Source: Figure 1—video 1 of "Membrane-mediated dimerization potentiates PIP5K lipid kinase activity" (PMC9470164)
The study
The authors use purified proteins, cell lysates and artificial membranes to ask how two families of lipid kinases, PIP4K and PIP5K, bind membranes containing the lipid PI(4,5)P2, and whether they do so as single proteins or as complexes.

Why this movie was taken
It is part of the basic comparison of the two kinases at very low density. No cells are in view. Human PIP4KB fused to the green fluorescent protein mNeonGreen was made in HEK293 cells; the cleared lysate was diluted to picomolar levels (1 pM in the figure legend) and placed on a glass-supported lipid bilayer of 96% DOPC and 4% PI(4,5)P2. TIRF microscopy lights only the layer near the glass, so spots report labelled kinase at the membrane. About 80% of the tags are fluorescent. Illumination is continuous and chosen to bleach the tags. Single greyscale panel; printed clock runs from 0.0 to 9.9 s, with frames apparently about 0.1 s apart. Scale bar 2 µm.

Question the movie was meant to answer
How do the number, brightness and movement of individual membrane-bound spots change over time under this illumination?

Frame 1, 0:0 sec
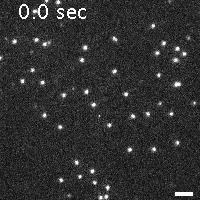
Single PIP4KB particles are sitting on a fluid membrane, held there by PI(4,5)P2, the only anionic lipid in an otherwise neutral DOPC bilayer. In cells this kinase phosphorylates PI5P to make PI(4,5)P2, so here it is docked on its own product. No PI5P has been added, so the movie probes binding rather than catalysis. Kinase in solution moves too fast and is too dilute to form a spot, so each sharp point should be a protein that lingers at the membrane and can drift with the lipids it holds.

Crystal structures show PIP4Ks as homodimers. If dimers bind here, 80% tag maturation predicts that about two thirds of visible particles carry two fluorescent tags and one third carry one, so bleaching should often dim a spot in two steps before it vanishes. Loss in one step could mean a single working tag or dissociation.

At time zero roughly 50 particles are bound, about one per 10 µm², well separated and without large clusters. Nearly four fifths fall into one narrow, bright class, which suggests similar composition and is slightly more than the two-tag share predicted for dimers. The rest are half as bright or less, perhaps carrying one tag or only briefly bound. One elongated pair is probably two neighbouring particles. A single frame cannot yet show mobility or subunit number.

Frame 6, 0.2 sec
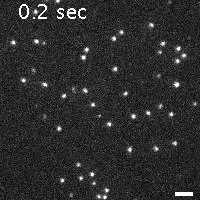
The PIP4KB particles are diffusing in the plane of the membrane. Most shift about 0.1 to 0.4 µm in 0.2 s, with neighbours moving in different directions, so this is random drift, not flow. That implies very roughly 0.05 to 0.1 µm²/s, well below the 2 to 3 µm²/s measured for a lipid-like dye in another supported bilayer [PMC4704007]. Each particle probably holds several PI(4,5)P2 molecules at once, as a dimer could.

Bleaching probably already shows too: six bright particles become faint but remain near where they were, two by 0.1 s and four only by 0.2 s. Loss of one tag from a two-tag complex would do this, whereas dissociation would remove the whole signal; blinking is still possible. The few particles that have gone entirely were already faint or at the field edge, and one bright particle appears about 1 µm from an existing one, probably newly bound from solution.

The elongated pair is now a single compact, very bright spot, which may be overlap and is not proof of association.

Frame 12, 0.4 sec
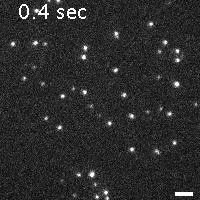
Photobleaching is now turning many PIP4KB particles dim before they disappear, which is what complexes with more than one labelled kinase should do. Four bright particles drop to a much fainter level between 0.2 and 0.4 s yet stay on or close to their track; one is already faint at 0.3 s and holds about that level at 0.4 s. Two more fade in stages, bright, then weaker, then barely detectable. Because the dimmed particles remain bound, a tag probably bleached while the kinase stayed on its PI(4,5)P2, though blinking could mimic some of this.

In the lower group a fully bright particle vanishes between 0.2 and 0.3 s with no dim stage, so a whole complex probably dissociated, since a single working tag should not be this bright. In the same frame a particle about 1.9 µm away brightens by at least half and stays so, as if another labelled complex had landed on it. The same kinase may have hopped through solution, because that distance is far too great for lateral diffusion in 0.1 s, but two unrelated events remain possible.

The unusually bright compact spot persists with little movement. Slow particles closer than the optical limit would stay unresolved this long, so association is unproven. Other particles keep drifting slowly.

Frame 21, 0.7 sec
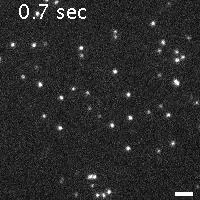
Bleaching continues to dim PIP4KB complexes in steps while diffusion carries crowded ones apart. At least three bright particles drop to a fainter level by 0.6 or 0.7 s yet stay visible close to their tracks, consistent with one tag bleaching in a membrane-bound dimer. Another fades at 0.6 s and is almost undetectable at 0.7 s, with two drops too close together to say whether bleaching or dissociation ended it.

The lower spot that brightened at 0.3 s resolves into two particles about 0.5 µm apart, each about as bright as an ordinary bright particle, and the compact bright spot at right elongates. This suggests separate complexes drifting apart, so a doubly bright spot need not be a larger assembly.

Signal also returns: two particles that dimmed at 0.4 s are fully bright again at 0.5 s and stay so, one at left and one in the upper right group. Their tags probably blinked, because they recover on their tracks to the level held before. With such gains and resolved pairs, the visible number stays in the mid-forties.

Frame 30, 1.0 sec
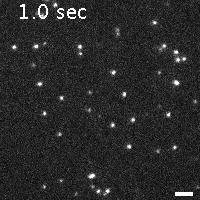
PIP4KB complexes that were already faint are now going dark, which is what the final bleaching step of a dimer would look like. Two of these weaken by 0.9 s and are undetectable at 1.0 s, and two other weak ones follow the same course, leaving only a trace. A tag lost partway through an exposure gives an intermediate value, so this fade need not mean extra subunits, and dissociation or a blink could equally end each track.

One bright particle drifts along a continuous track, then drops to a weaker level at 1.0 s while still bound. One tag probably went dark, but with a single dim frame a blink cannot be told from bleaching.

Binding from solution probably continues, since a particle appears at 0.8 s in bare membrane and stays to 1.0 s. Two bright complexes, separate at 0.7 s, drift together until they almost fuse optically; this probably reflects chance encounter. Most others keep diffusing at the same slow pace, and losses modestly exceed gains.

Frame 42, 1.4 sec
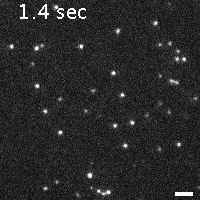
One PIP4KB complex gives the best evidence so far that a tag can bleach while the kinase stays bound. It drops from bright to faint between 1.0 and 1.2 s, then holds about half its former signal along a slow, continuous track to 1.4 s. This fits a dimer left with one working tag. Another bright particle dims only at 1.4 s, so its step is provisional, because a neighbour dims at 1.3 s and recovers by 1.4 s.

Blinking is also plain: the particle that dimmed at 1.0 s stays weak until 1.2 s, then is fully bright again at 1.3 and 1.4 s. Its dark tag most likely recovered while the kinase stayed docked, so a drop held for two or three frames is not secure.

Diffusion still confuses brightness with subunit number. Two faint particles apparently converge into one brighter spot, while one very bright spot stretches and resolves into two weaker particles about 0.5 µm apart, so overlap could mimic a multi-tag complex. Gains nearly balance losses, leaving about 40 visible particles.

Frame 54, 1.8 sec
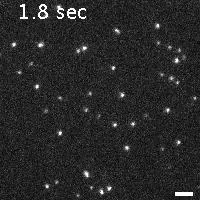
PIP4KB complexes again lose fluorescence while remaining on the membrane. In the crowded group, one of two bright neighbours becomes faint at 1.6 s and holds that level to 1.8 s, as expected if one tag in a dimer bleaches. Another bright particle dims in place only at 1.8 s, so that step is provisional.

Blinking shows again: one faint particle disappears at 1.7 s and returns at 1.8 s almost where it was at 1.6 s. Its kinase probably stayed docked while the tag went dark, so a one-frame loss cannot be read as dissociation.

A weak particle appears at left at 1.5 s and persists. It may be newly bound, but a weak particle went dark about 0.6 µm away half a second before, a distance diffusion could cover, so a recovered tag fits as well. Another emerges beside a bright particle and moves about 0.8 µm away by 1.8 s. The bright one does not dim, favouring a new arrival or a separate, overlapped complex over a dimer splitting. Elsewhere a bright and a faint particle drift into one spot, so overlap still complicates brightness.

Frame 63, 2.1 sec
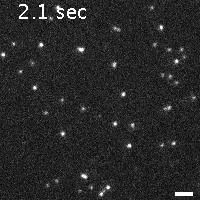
PIP4KB complexes keep losing tags while bound. The left-hand particle whose step was provisional at 1.8 s stays at the lower level through 2.1 s near the same place, as expected if a dimer is left with one working tag. Blinking can be superimposed on bleaching. At upper left another bright particle drops almost to background at 1.9 s, then returns to only half its former signal at 2.0 and 2.1 s, so probably one tag recovered and the other did not. A faint particle nearby also goes dark at 1.9 s and is back by 2.1 s, its kinase probably still docked.

A bright particle right of centre weakens and elongates at 1.9 and 2.0 s but is already brighter at 2.1 s, so this is not a clear step; a blink or two overlapping particles would explain it.

Diffusion exposes overlap elsewhere. The very bright spot near the lower edge opens into two bright particles about 0.5 µm apart at 2.0 s, then nearly closes, so its brightness need not mean a larger complex. The upper spot formed earlier by two converging particles dims and elongates, suggesting bleaching within an overlapped pair.

One weak particle is gone from 2.0 s, but newcomers and a bright particle drifting in across the field edge largely offset such losses.

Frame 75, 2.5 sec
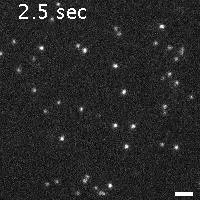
PIP4KB complexes are shifting from bright to faint while the number visible stays near 40. That is what bleaching should do to kinases that carry more than one tag and stay docked on PI(4,5)P2. In the crowded group at upper right, the bright particle drops to a faint level at 2.4 s and holds it to 2.5 s. A bright particle at left dims only at 2.5 s, so that step is provisional. The close bright pair above the lower edge also weakens at 2.5 s, each member now well below the pair's earlier combined signal.

Blinking continues beside it: the bright member of the close trio dims at 2.3 s and is faint at 2.4 s, but has begun to recover at 2.5 s.

The two upper-left complexes that overlapped at 2.1 s now resolve about 0.9 µm apart. One stays bright and the other weakens from 2.3 s, so bleaching is acting on separate, overlapped complexes.

Right of centre, a particle brightens at 2.2 s, elongates by 2.4 s, then becomes compact and weaker at 2.5 s, back to the level it had before 1.9 s. A second kinase probably overlapped it briefly. One faint particle vanishes at 2.2 s and does not return, leaving bleaching of its last tag or dissociation open.

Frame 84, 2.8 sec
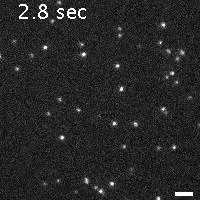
Tags keep bleaching on membrane-bound PIP4KB, and blinking complicates the step count. The clearest step is in a bright particle below the two bright neighbours near the centre: it drops to about half at 2.7 s and holds that level at 2.8 s along the same slow track, as a dimer left with one working tag should.

The left-hand particle that dimmed at 2.5 s goes further: it is gone at 2.6 s and does not return by 2.8 s. It was fully bright at 2.4 s, so either two tags bleached within 0.2 s or the whole complex left partway through an exposure, which would also give one intermediate frame.

A different bright particle dims at 2.7 s but is bright again at 2.8 s, so one tag probably blinked. The bright member of the trio near the lower edge is also back to full brightness from 2.6 s. One weak particle at upper left disappears at 2.6 s, returns near the same place at 2.7 s, then weakens, its kinase probably docked throughout.

A bright particle at the lower edge from 2.7 s may have drifted in, whereas a faint one in bare membrane at 2.8 s could be a new arrival. Such gains keep the visible number roughly steady.

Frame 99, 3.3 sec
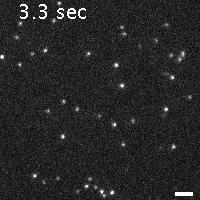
PIP4KB complexes are again losing tags while staying docked. The bright particle near the upper right corner weakens at 3.0 s and holds a faint level from 3.1 to 3.3 s along a continuous track, as expected of a dimer left with one working tag. A bright particle at upper left makes a similar drop at 3.2 s. Two others, one near the centre, dim only at 3.3 s, so those steps are provisional.

A bright particle appears at 3.3 s in bare membrane near the lower left. If it persists, reaching full brightness within one frame would suggest that PIP4KB binds as a preassembled dimer rather than assembling from monomers on the membrane.

The faint particle suggested as a new arrival is gone by 2.9 s, so brief binding or bleaching could end it. Another fades out by 3.2 s. Near the lower edge, an elongated spot and a compact one each separate into two particles, so overlap still inflates some brightness.

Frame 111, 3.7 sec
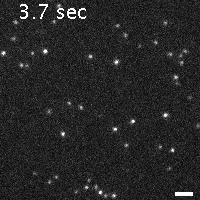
PIP4KB supplies a useful test of how it reaches the membrane. The kinase that landed at lower left at 3.3 s stays bright through 3.6 s, then drops to a faint level in the same place at 3.7 s. Arriving bright and dimming while still bound is what a preassembled dimer carrying two tags should do, although the dim level rests on one frame.

A bright particle just right of centre behaves differently: it is bright through 3.5 s, only a trace at 3.6 s and gone at 3.7 s. Dissociation of a whole complex fits, as do two bleaching steps in quick succession or tags that are dark for a moment. The last is a real possibility, because the weak particle at right that faded out at 3.2 s is back in almost the same place by 3.5 s.

Another particle, below it, is weak at 3.3 s but bright from 3.4 s onward. Tag recovery would explain this, so dimming seen only at 3.3 s cannot be counted as bleaching; a second kinase landing there is also possible. Binding continues, with a faint particle appearing in bare membrane at lower right at 3.6 s and persisting.

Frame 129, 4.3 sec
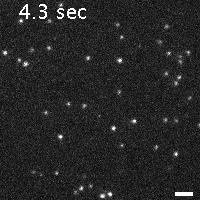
PIP4KB again reaches the membrane already bright. At upper left a particle absent at 3.6 s is faint at 3.7 s, about 0.6 µm from an existing one, fully bright at 3.8 s and still so at 4.3 s. A preassembled dimer with two working tags, landing partway through an exposure, would do this, while its neighbour keeps its own weaker signal.

Complexes also lose and regain fluorescence while staying bound. The bright particle at upper left drops at 3.9 s and remains weaker through 4.3 s on a slow, continuous track, as expected of a dimer left with one working tag. Two other bright particles, near the centre and at lower left, dim at 3.9 and 4.0 s but are bright again by 4.2 s, so their tags probably blinked. The particle just right of centre that went dark at 3.7 s reappears at 3.8 s, about 0.3 µm from where it was bright at 3.5 s, and holds half its former signal to 4.3 s. Its kinase probably stayed docked, with one tag bleached and the other briefly dark.

Faint particles appear beside a bright particle at right at 3.9 s and near the right-hand pair at 4.1 s, and both persist, probably newly bound. Another at upper left fades out by 4.3 s, through bleaching, blinking or dissociation.

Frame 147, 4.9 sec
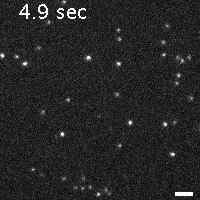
Two PIP4KB complexes complete the sequence expected when both tags of a bound dimer are lost in turn. One left of centre dropped from bright to about half at 0.4 s and held that level for over four seconds, always more than 1 µm from any neighbour; it is undetectable at 4.9 s. Another toward the lower right did the same between 0.6 and 4.7 s and is dark from 4.8 s. Bleaching of the last tag fits, although dissociation or a blink could end either track.

An upper-left particle also fades by stages and is gone from 4.8 s. Just below the centre, a bright particle weakens at 4.6 s, is at about half at 4.7 and 4.8 s, then dark at 4.9 s.

Tags recover as well: the bright particle at the left edge dims at 4.4 and 4.5 s and returns at 4.6 s. At right, a faint particle is dark or nearly so at 4.5 and 4.6 s, then reappears nearby, its kinase probably still docked. Its neighbour brightens by 4.5 s and stays bright. At upper left, the particle that faded out at 4.3 s is back in nearly the same place from 4.6 to 4.8 s and dark again at 4.9 s, so its tag is probably blinking. Losses now outnumber gains by several particles.

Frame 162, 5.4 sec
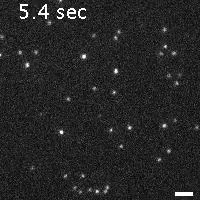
PIP4KB particles exchange with solution while bleaching continues, and one sequence shows how this can mimic a dimer splitting. At lower right a faint particle appears at 5.2 s in bare membrane, about 1.8 µm from a bright one. The bright particle weakens only from 5.3 s, so the newcomer probably landed independently and a tag then bleached or blinked. At right, a particle dims at 5.1 s just as a faint one appears about 1.2 µm away, too far for this slow diffusion in 0.1 s, again favouring landing plus bleaching.

Below the centre, the particle that went dark at 4.9 s is back close by at 5.0 s and holds half its original signal to 5.4 s. Its kinase probably stayed docked, with one tag bleached and the other briefly dark. By contrast, the complexes left of centre and toward the lower right that went dark at 4.9 and 4.8 s do not return, so their losses look complete.

A faint particle near the right edge is gone from 5.2 s, through bleaching or dissociation, whereas the bright one at the left edge is drifting out of view. Two faint arrivals in bare membrane at 5.4 s are provisional, but gains roughly offset losses.

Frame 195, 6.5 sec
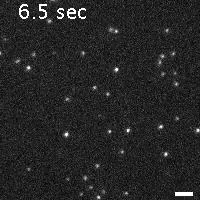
PIP4KB complexes continue to lose tags while docked on PI(4,5)P2. The clearest case is the bright particle left of centre near the top: apart from a one-frame dip at 6.0 s it stays bright to 6.1 s, then is at about half at 6.3 and 6.5 s on the same slow track, as expected of a dimer left with one working tag, though a blink this long is possible. At left, a complex reduced to about half since 1.8 s goes dark at 6.4 s and is still absent at 6.5 s, which would be its second and last tag.

One faint arrival from 5.4 s proves real: it drifts slowly left of centre and is still bound at 6.5 s, at the brightness of a single tag. The other has gone by 5.6 s. Kinases also land near the lower edge at 5.7 s and above it at 6.3 s; both persist.

Blinking is frequent. A particle near the centre is dark at 6.1 s and returns close by at 6.3 s, probably docked throughout. At lower right, the particle that weakened at 5.3 s is bright from 5.5 s onward, so its tag had only blinked. Its fainter neighbour disappears by 5.9 s.

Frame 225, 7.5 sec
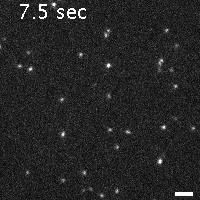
PIP4KB complexes are losing signal faster than new ones bind, so the visible number falls from the high to the low thirties. The arrival from 5.4 s, just left of centre, carries only about one tag's signal to 6.6 s, flickers at a lower level from 6.8 to 7.4 s on one slow track, and is only a trace at 7.5 s. Because it starts at single-tag brightness, this fade is not a two-tag sequence; flickering of one tag fits, and the last drop could be a blink.

Near the lower edge, a particle that brightened to the two-tag level by 6.8 s is still bright at 7.0 s, then gone at 7.1 s and does not return, with no dim stage seen. Dissociation of a whole complex fits better, but two quick bleaching steps remain possible. Its neighbour is dark at 7.0 and 7.1 s, then reappears close by from 7.2 s, its kinase probably still docked.

At upper right, two complexes diffuse into one compact bright spot at 7.1 s that stretches again by 7.5 s, so overlap, not assembly, probably explains the brightness. The bright newcomer at the top drifted in across the field edge.

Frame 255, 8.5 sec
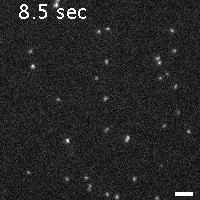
PIP4KB complexes keep losing tags while docked, so bright particles are fewer although the total stays near 30. A bright particle right of centre drops at 7.9 to 8.0 s and holds a weaker level to 8.5 s along its track, as expected of a dimer left with one working tag. Another, toward the lower right, is bright to 8.1 s, at about half from 8.2 to 8.4 s and nearly undetectable at 8.5 s, consistent with two tags bleaching in turn. At upper left, the complex that fell to half at 6.3 s fades at 7.8 s and is gone from 7.9 s, a second such loss. The brightest particle above the centre dims only at 8.5 s, so that step is provisional.

The particle reduced to a trace at 7.5 s brightens at 7.6 s, goes dark at 8.0 s and is back close by from 8.1 s, so its tag blinks.

Two particles below the centre drift together into one bright, elongated spot at 8.3 s, probably overlapping rather than assembling. Another appears at lower right by 8.0 s and persists, probably newly bound, while a weak one at left also fades out by 8.0 s.

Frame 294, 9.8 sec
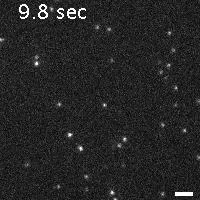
PIP4KB keeps exchanging with solution while bleaching continues, so the count stays near 30, against about 50 at the start. Below and left of centre, a kinase appears in bare membrane, faint at 8.9 s and fully bright from 9.0 s. Landing of a preassembled two-tag dimer partway through an exposure would explain this. Its bright neighbour, 1.9 µm away, drops to a trace at 8.9 and 9.0 s and is bright again at 9.1 s about 0.3 µm from where it was, so it probably stayed docked or rebound at once; even deep signal loss need not mean lasting dissociation.

The bright particle above the centre that dimmed at 8.5 s holds half its former signal to 9.5 s, so one tag had probably bleached. It then goes dark at 9.6 and 9.7 s and reappears weakly at 9.8 s, so the remaining tag blinks.

Diffusion separates the elongated spot right of the newcomer into two particles almost 1 µm apart, supporting overlap rather than assembly. At left, two other complexes drift together by 9.3 s, then partly resolve.

Three weaker particles are lost: one near the lower edge by 9.3 s, one left of centre by 9.5 s and one below centre by 9.8 s, through last-tag bleaching or dissociation.

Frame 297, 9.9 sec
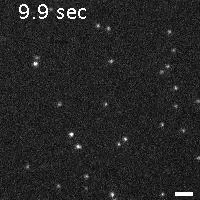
PIP4KB complexes barely move in this last 0.1 s, most shifting less than about 0.3 µm, so they still diffuse slowly on PI(4,5)P2. Three or four weak signals are no longer detectable: two near the upper right group, one below the centre and one at the left edge, which may have drifted out. With no later frame, blinking cannot be separated from last-tag bleaching or dissociation. The particle above the centre that had gone dark at 9.6 s brightens from faint to the single-tag level, so its tag has recovered and the kinase was probably docked throughout. The bright newcomer below and left of centre and its neighbour remain bright.

Just under 30 particles remain, against about 50 at the start, and only four are still bright. Over the movie, repeated drops to about half on continuous tracks, some followed by complete loss, favour PIP4KB binding as complexes with more than one tag, probably dimers. Blinking, overlap and new binding mean that firm subunit counts would need brightness measured along many tracks.

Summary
PIP4KB docks on a fluid membrane by holding PI(4,5)P2, drifts within it, and exchanges with a very dilute pool in solution. At 0.0 s about 50 kinase particles are bound, mostly bright and well separated. The number falls to about 40 by 1.0 s, stays near there until about 5 s, then declines to just under 30 at 9.9 s. Brightness falls faster than number: 39 particles are bright at the start, about 10 at 3 s and four at 9.9 s, and the combined signal drops to about a third. Kinases that stay docked while their tags bleach would produce this. Particles group around two brightness levels about twofold apart, and individuals step from the upper to the lower on continuous tracks, as at 1.1, 2.7 and 6.3 s. Tags also blink, as at 3.7–3.8, 3.9–4.2 and 9.6–9.8 s. New particles keep appearing, and neighbours meet and part without visible lasting assembly.

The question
Number falls by nearly half, brightness falls more strongly, and slow random movement continues throughout. The movie answers this descriptive question clearly, though counts are approximate and dissociation and landing contribute to them. It supports, without proving, that the particles are dimers. A few complexes lose signal in two complete steps: the best, left of centre, is bright to 0.3 s, at half from 0.4 to 4.8 s and then absent, never within 1 µm of a neighbour; another at left does so at 1.8 and 6.4 s. Bright and faint particles diffuse equally fast, as expected if the faint ones are the same complexes with one tag dark. In the companion movie of PIP5KB, particles show one brightness level only. Blinking, overlap and uncertain track identity still prevent a subunit count for every particle, and dissociation could end any single track.

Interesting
1. PIP4KB moves slowly, at about 0.07 µm²/s, roughly a quarter of the speed of PIP5KB in the companion movie. Each complex may hold several lipids. I am fairly sure of the slowness, less of the cause. Tracking a dimer-breaking mutant at different PI(4,5)P2 densities, beside a labelled lipid, would test it. One weak point near the centre stays fixed for several seconds; it may be a camera or bilayer defect and should be excluded.

2. At least three particles appear in bare membrane at or near two-tag brightness within one or two frames, at 3.3, 3.7–3.8 and 8.9–9.0 s, and the first then dims in place. Dimers may form before landing. The evidence is moderate, since several other arrivals carry only one tag's signal, more than 80% maturation would predict in so few events. Earlier bleaching, or a bleached kinase that rebinds, could explain those. Two-colour PIP4KB mixed before or after dimerisation would show whether both colours land together.

3. Some arrivals last under about 1 s, while other particles can be followed for all 9.9 s. Two binding modes are possible, but bleaching and blinking could create the difference. At 0.3 s one complex vanishes as a spot 1.9 µm away brightens, so brief hops through solution are a third possibility. Dwell times measured at several light intensities, with brightness at landing, would separate them.

